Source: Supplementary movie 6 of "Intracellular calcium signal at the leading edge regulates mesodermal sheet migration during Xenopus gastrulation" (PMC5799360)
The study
The authors image calcium in the leading edge mesoderm (LEM) of Xenopus laevis during gastrulation, and use drugs to test how calcium and cell migration are related.

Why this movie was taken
A dorsal marginal zone explant including the LEM, cut at early gastrula (about stage 11) and placed on fibronectin-coated glass, is treated with cytochalasin-D (1 µM in the matching figure), which disrupts actin. Left: membrane-targeted RFP, showing cell outlines. Right: YFP/CFP ratio of the FRET calcium sensor YC-Nano3GS in pseudocolour; no colour bar is shown, but warmer or brighter colours presumably mean more calcium. Speckles outside the tissue are probably ratio noise. The free edge, with the first row of leader cells, faces the empty space at the top. Spinning-disk confocal, 10x objective; printed clock 0' to 88' (taken as minutes), 23 frames, so about 4 min apart. No scale bar. Drug identity rests on the caption and file order; no label in the frames confirms it.

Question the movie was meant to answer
In an explant treated with this actin drug, does calcium change over time, and if so in which cells, and what do the tissue edge and cells do?

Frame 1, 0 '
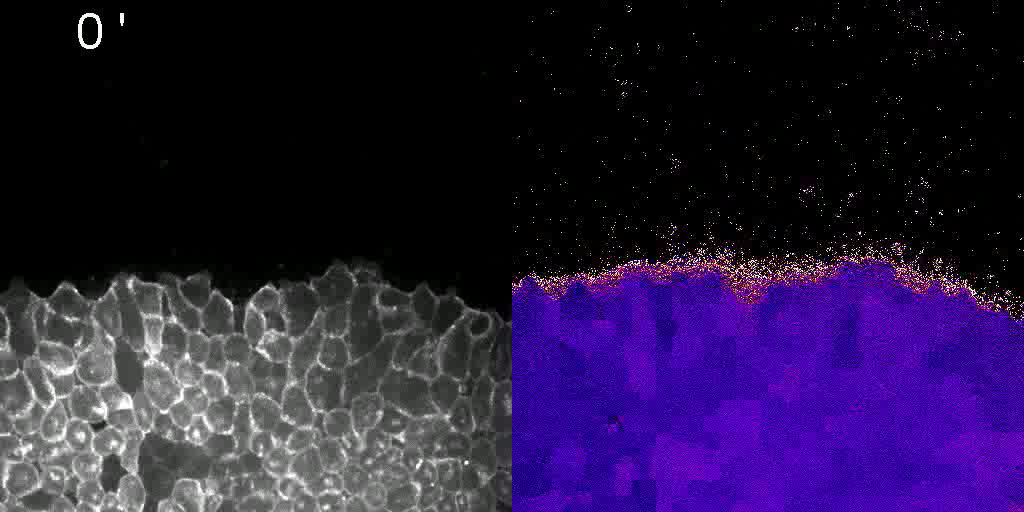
The leading edge mesoderm is the front of the involuting mesoderm, a cohesive sheet that crawls over fibronectin on the blastocoel roof during gastrulation. Here the glass supplies the fibronectin. In this tissue leader cells normally extend actin-driven lamellipodia, grip fibronectin through integrins and pull the attached followers, while cadherin junctions linked to keratin filaments balance that pull from behind (PMC11360141). Work in other migrating cells links calcium to actomyosin contraction and adhesion turnover, and calcium can enter through stretch-sensitive channels or leave internal stores. Cytochalasin-D caps growing actin filament ends, so the experiment asks whether calcium activity persists, falls or rises when protrusion and cortical tension are compromised; keratin is not its target.

At the start the sheet is still coherent. Membrane-RFP outlines closely packed polygonal to rounded cells, with a few dark gaps deeper in the tissue, and a scalloped front row whose cells show only short, blunt points and no obvious broad lamellipodia; at this magnification thin ones could be missed. YC-Nano3GS reports a low, nearly uniform ratio, with slight cell-to-cell differences and no cell clearly in a transient. The high-ratio fringe along the free edge is probably noise from dim signal, so it is not evidence of raised calcium in leaders.

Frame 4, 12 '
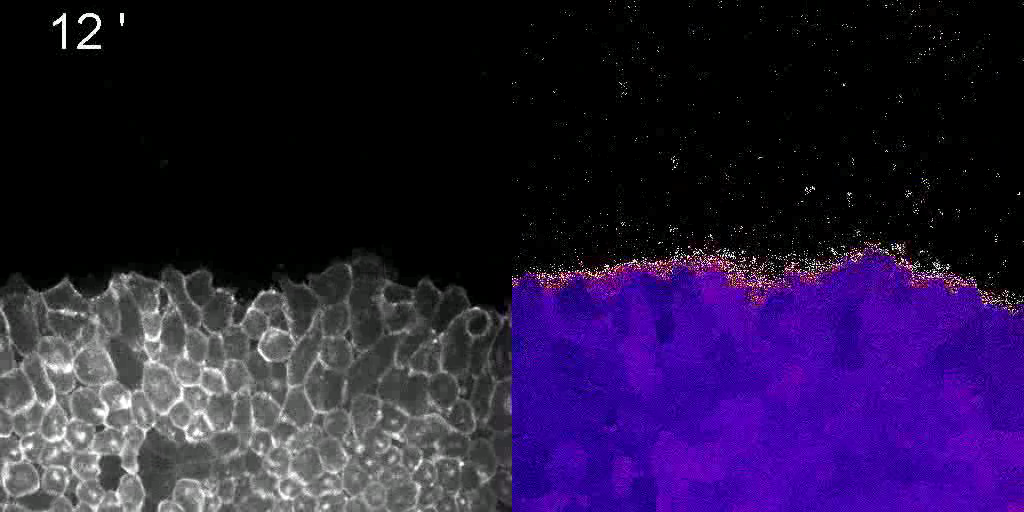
Over these 12 minutes the mesoderm stays cohesive but hardly migrates. The scalloped front row moves forward by only about a tenth of a leader's width, with a somewhat larger shift at its most prominent bulge and small reshaping of the blunt cell tips. That fits leaders that cannot sustain actin-driven protrusion: the study's untreated explant, filmed with the same objective and interval, advances three to four times as far in its first 12 minutes, though that is one explant against one. Junctions mostly hold and neighbours stay together, so any loss of cortical actin has not yet pulled the sheet apart. A cell just behind the front row becomes rounder and more brightly outlined, perhaps because local tension or adhesion is shifting, or because it moved into focus. A small gap deeper in the sheet narrows or closes.

YC-Nano3GS still reports a low ratio, and the slight differences between cells persist. No cell shows a clear transient, although spikes shorter than the 4-minute interval could be missed. The untreated explant already has active front cells at its first frame, so this silence is not the usual state of the tissue.

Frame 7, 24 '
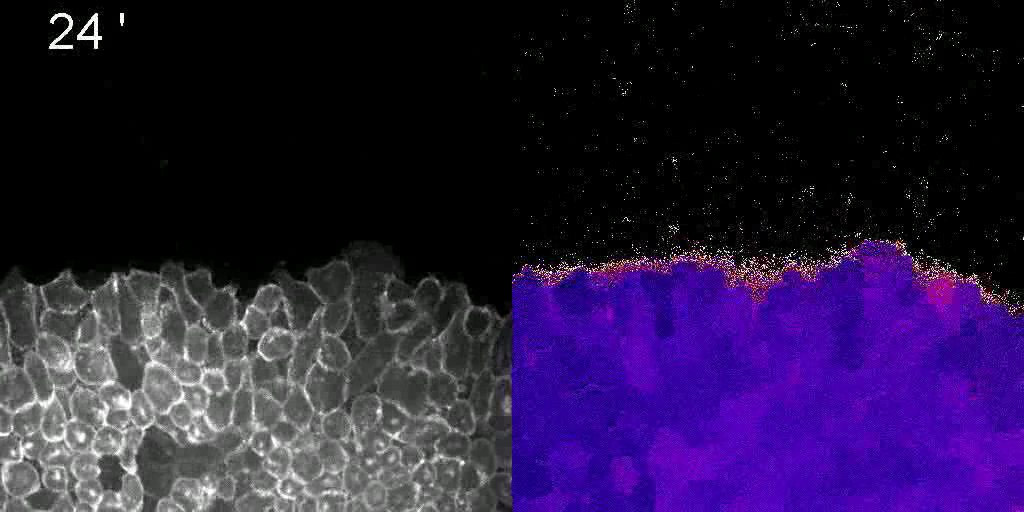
One leader cell now raises its calcium while the mesoderm around it stays quiet. YC-Nano3GS reports a higher ratio filling a cell-sized patch in the front row, just beside the most prominent bulge. The rise is absent at 20' and present at 24', so it began within about 4 minutes. It extends inward from the noisy fringe as a compact block, so a real transient is more likely than edge noise. Immediate neighbours show no comparable rise, arguing against a spreading intercellular wave. Release from internal stores or entry through membrane channels could produce it; the ratio can't tell them apart. If the drug is acting, a leader can still signal despite compromised actin.

The bulge creeps slightly farther forward as a dim, rounded front. This could be a weakly restrained, bleb-like protrusion or a thin lamella, so protrusion is not wholly abolished. Elsewhere the edge barely advances and junctions hold.

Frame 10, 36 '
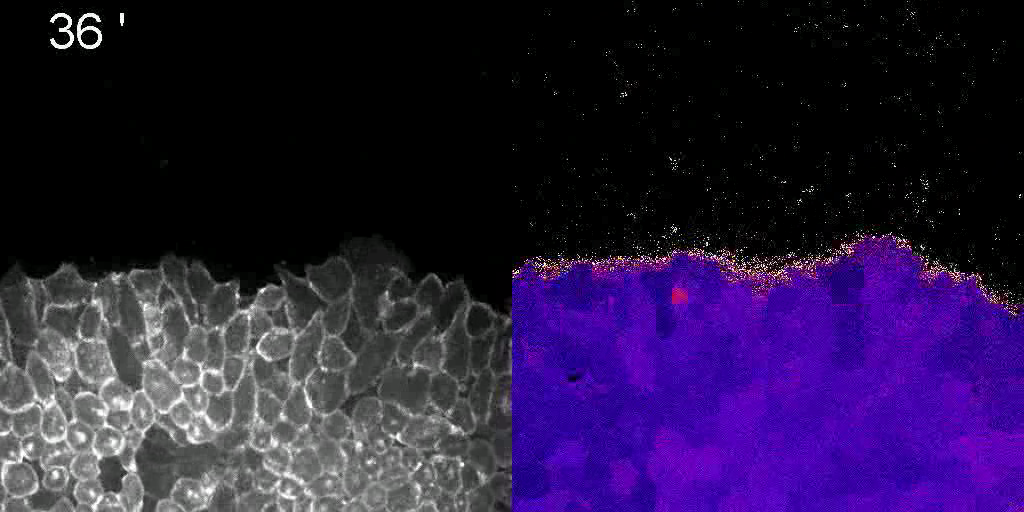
Calcium transients now recur in the leading mesoderm, mostly among its leaders, as isolated events in one cell at a time, and each new frame brings in a cell that has not fired before. In the leader beside the bulge, the YC-Nano3GS ratio climbs further at 28' and is back near baseline by 32', confirming a true transient lasting roughly 4 to 12 minutes. A distant, narrow leader fires by 28', is still raised at 32' and is quiet by 36'. Another, on the bulge's opposite flank, rises only at 32'; by 36' it reads slightly below the deeper tissue. That need not be an undershoot as pumps clear calcium, because front cells that have not fired read about as low. At 36' a small patch lights up just behind the front row.

These sites are separated by quiet cells, so each cell probably triggers itself rather than receiving a wave. Deeper mesoderm stays low, so exposure at the free edge may favour firing. If the drug is acting, intact actin dynamics are not strictly required. The firing leaders show no obvious contraction or advance, and the sheet stays cohesive, its edge only about a third of a leader's width ahead of where it began.

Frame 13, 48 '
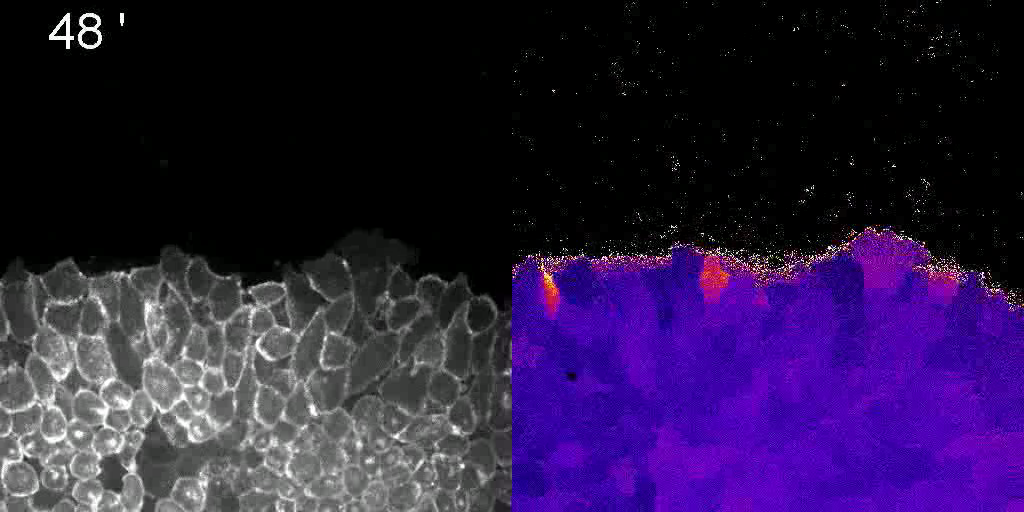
Leader cells are now firing more often, and by 48' the earliest ones have started to fire again. By 40' the small patch behind the front row is quiet and an elongated leader farther out on the far flank of the bulge has fired; it is back near baseline by 44'. A front-row cell just ahead of that earlier patch fires at 44', and by 48' it is quiet while its adjacent leader is high. Also at 48' the distant narrow leader has a strong YC-Nano3GS rise, its second after about 20 minutes, and the small leader beside the bulge, first to fire at 24', is rising again after about 24 minutes. The bulge itself rises only weakly.

The neighbour-to-neighbour sequence slightly weakens my earlier view that each cell triggers itself: a local relay through junctions or secreted signals is possible, but so is coincidence. The two repeats suggest that a leader recovers for about 20 minutes before it fires again, perhaps while stores or receptors reset. Deeper mesoderm still shows no clear transient.

The bulge's dim front has spread steadily since the start, to about three quarters of a leader's width ahead, and was doing so before its rise. Growth sustained this long suits a thin lamella better than a short-lived bleb. The sheet stays cohesive, so if the drug is acting, calcium signalling rises without fast collective migration.

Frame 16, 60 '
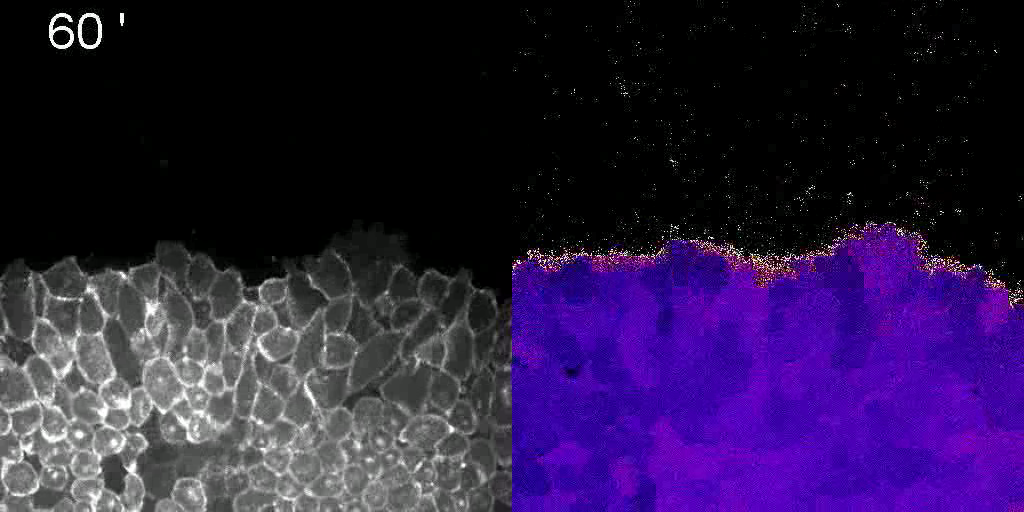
The leaders keep firing in brief, staggered pulses, several of them repeats by cells that fired earlier, and by 60' the front row is mostly quiet again. The strong YC-Nano3GS rises in the distant narrow leader and the leader that fired at 48' are nearly gone by 52', while the small leader beside the bulge stays raised at 52' and is quiet by 56'. Then the leader on the bulge's near flank fires at 56', 24 minutes after its pulse at 32', as does the small patch just behind the front row, 20 minutes after its pulse at 36'. Both are down by 60', leaving a weak rise at the far end of the front row. Four sites have now fired twice, each after 20 to 24 minutes. Quiet cells separate the two active at 56', so a shared recovery time within each cell explains the timing more simply than a relay.

The leader that peaked at 48' reads below the deeper tissue and stays low through 60', like its neighbour. Leaders that have not fired are about as low, so this looks like a property of the front row rather than an undershoot after firing.

The bulge's thin front becomes fainter and more ragged and gains about a quarter of a leader's width, and the cohesive sheet barely advances: pulsing is not coupled to visible migration.

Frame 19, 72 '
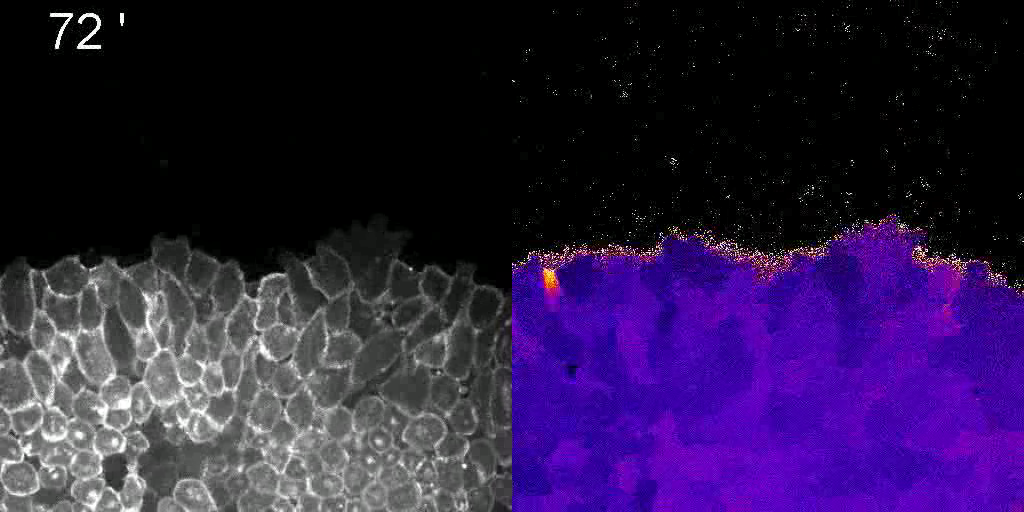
The leaders pass through a quieter spell, then fire again, so calcium pulsing is intermittent but still active late in the recording. The weak rise at the far end of the front row is gone by 64', when a small high-ratio patch in the notch beside the bulge adjoins the noisy fringe and may not be a transient; by 68' the row is nearly silent. At 72' the narrow leader far from the bulge has a strong YC-Nano3GS rise, highest toward its free edge. This is its third pulse, after 28' and 48', so its intervals are about 20 and 24 minutes. A weaker rise on the bulge's far flank, between the small leader that fired at 24' and 48' and its elongated neighbour, extends behind the front row. The wide stretch of quiet cells between them argues for separate triggers, though the weaker rise may span two neighbours and leaves local coupling possible. Deeper mesoderm remains quiet.

Front-row cells, whether or not they have fired, still read lower than deeper tissue, which again argues against an undershoot. The bulge's thin margin becomes more pointed and gains slightly, but the cohesive sheet only creeps, and the strongly firing leader shows no obvious contraction.

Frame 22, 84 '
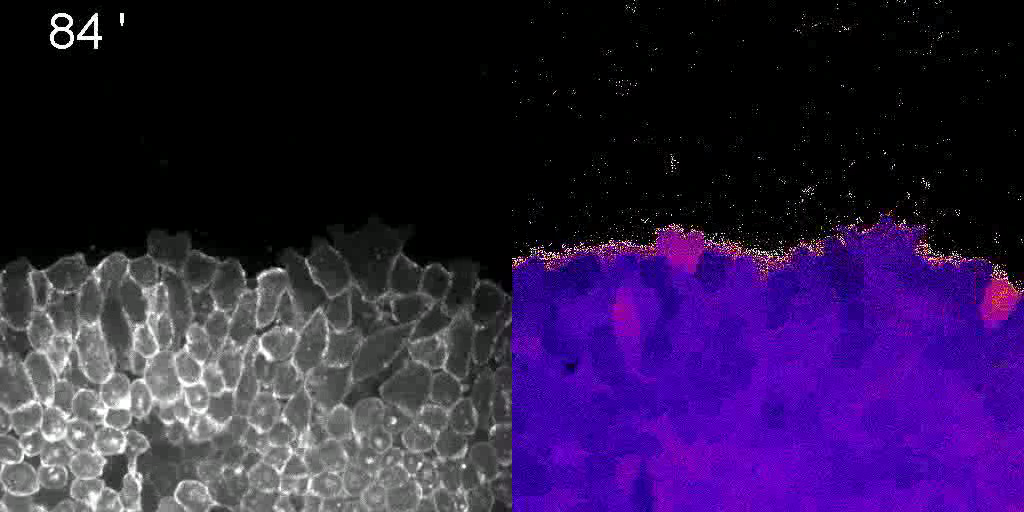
Calcium activity picks up again, and three adjacent leaders on the bulge's far flank now fire in sequence. The weak YC-Nano3GS rise there strengthens at 76' to fill the small leader beside the bulge, its third pulse after 24' and 48'. The elongated leader next to it is raised at 80', its second after 40', and its outer neighbour at 84', after a weak rise at 60', as the previous ones fall. This could be local coupling, but the first two are repeating roughly on their own earlier intervals, so independent recovery could give the same order. One cell per roughly 4 minutes is slow for the fast intercellular calcium waves known elsewhere; a secreted or mechanical cue is my guess.

Separately, the leader that fired at 44' fires strongly again at 80' and is fading at 84', although it had been reading low, so a low resting ratio doesn't prevent firing. The distant narrow leader is near baseline by 76'. An elongated follower behind the front row rises weakly at 76', dips at 80' and rises again, so pulsing isn't exclusive to leaders, and this cell does not share their long interval.

The twice-firing leader has a dim front that had been widening steadily long before this transient, so the pulse did not start it. The bulge hardly changes and the cohesive sheet barely advances.

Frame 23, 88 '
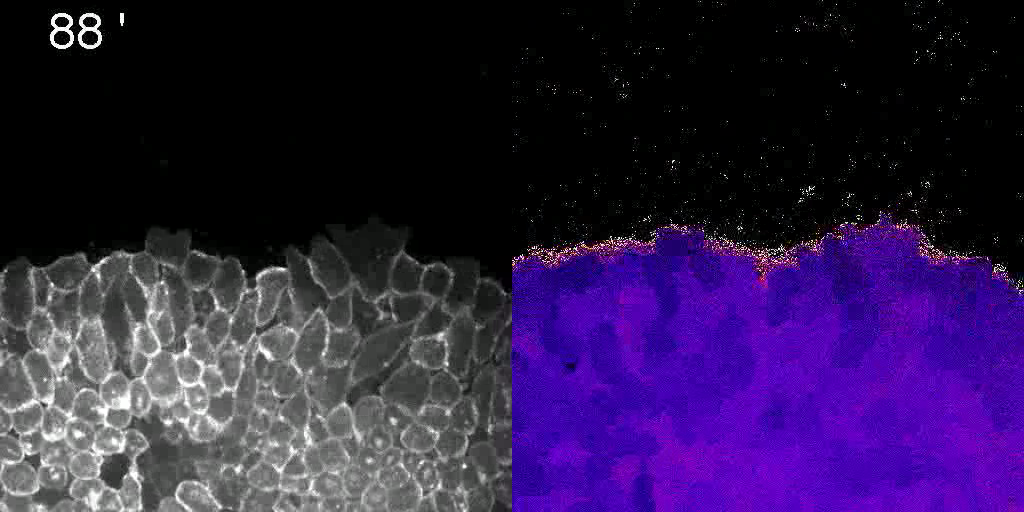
The active cells clear their calcium together, and the recording ends with a nearly silent front row. The YC-Nano3GS rise in the outermost leader of the three-cell sequence is gone by 88', and no visible neighbour takes over; that leader sits at the edge of the field, so any further relay would be out of view. The leader that fired at 44' and 80' falls back below the deeper tissue, as do front-row cells that never fired, so this is not a mark of firing. The follower is nearly back to baseline. A tiny high-ratio spot in the notch beside the bulge is too close to the noisy fringe to call a transient.

Over 88 minutes, then, calcium fires in brief, intermittent pulses, mainly in leaders and a few cells just behind them, many of which fire again after 20 to 28 minutes, while deeper mesoderm stays low. The sheet remains cohesive and most of its edge advances a little under one leader's width. The study's untreated explant goes four to five times as far in the same time, with about three times as many active patches. If the drug is acting, calcium signalling persists with poor migration and nothing suggests that it is raised, but that compares single explants.

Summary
Leading edge mesoderm normally advances as a cohesive sheet: leaders extend actin-driven protrusions over fibronectin and pull followers, while keratin-linked cadherin junctions balance the pull (PMC11360141). Calcium can influence contraction and adhesion, and cytochalasin-D should compromise the actin machinery.

At 0' membrane-RFP shows a coherent sheet with blunt leaders, and YC-Nano3GS reports a low, nearly uniform ratio. The first clear transient appears in one leader at 24'. From 24' to 48' a different cell joins in at each frame, mostly leaders, each for one or two frames. From 48' the same cells fire again, mostly after 20 to 28 minutes. The row is mostly quiet by 60' and nearly silent at 68'. A narrow leader fires for the third time at 72', three neighbours on the bulge's far flank fire in order from 76' to 84', and activity subsides by 88'.

Deeper mesoderm shows no transient. Its ratio creeps up slightly throughout, but so it does in the study's calcium-chelated (BAPTA-AM) explant, so this may not be calcium. The sheet remains joined; most of the edge gains a little under one leader's width in 88 minutes, and the bulge about one, through a thin front that grows until about 60' and turns ragged.

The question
The movie answers the descriptive question, within its 4-minute sampling. Calcium does change: brief pulses occur mainly in leaders and a few cells just behind them, against the quiet sheet at 0' and 88'. The frames at 24', 48', 72' and 80' to 84' show this best. The tissue stays cohesive and creeps forward, and firing leaders show no obvious contraction or advance.

It answers the drug question only with the companion movies. The untreated explant, filmed with the same objective and interval, advances four to five times as far, fires from the first frame and has about three times as many active patches. The BAPTA-AM explant shows no clear leader transients yet advances two to three times as far as this one. So if cytochalasin-D is acting, calcium pulses neither require normal actin dynamics nor suffice for normal migration. Each condition is one explant, colour scales may differ, and residual protrusion suggests that actin is not fully disabled.

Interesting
First, cells repeat. The narrow leader fires at 28', 48' and 72', the small leader beside the bulge at 24', 48' and 76', and the near-flank leader and a patch behind the row twice, 24 and 20 minutes apart. Two other leaders repeat only after 36 to 40 minutes, and a follower after 8. This could reflect stores or receptors that need about 20 minutes to recover. I am confident of the repeats, less so of a fixed interval. Faster, longer imaging with store-pump or channel inhibitors would test it.

Second, adjacent leaders fire in order from 76' to 84'. A secreted or mechanical cue could pass between them, but cells repeating on their own intervals could line up the same way; confidence is low. Comparing firing order with shuffled timings, then blocking gap junctions or extracellular ATP, would test coupling.

Third, the front row comes to read lower than deeper tissue, in leaders that fire and in those that stay silent. The BAPTA-AM explant has an even stronger low band, so an undershoot after firing is unlikely. Low resting calcium in spread cells could explain it, but thickness or sensor differences could mimic it; confidence is high for the pattern, low for the cause. A calcium-insensitive sensor control and in-cell calibration, combined with cell-shape tracking, would separate these.

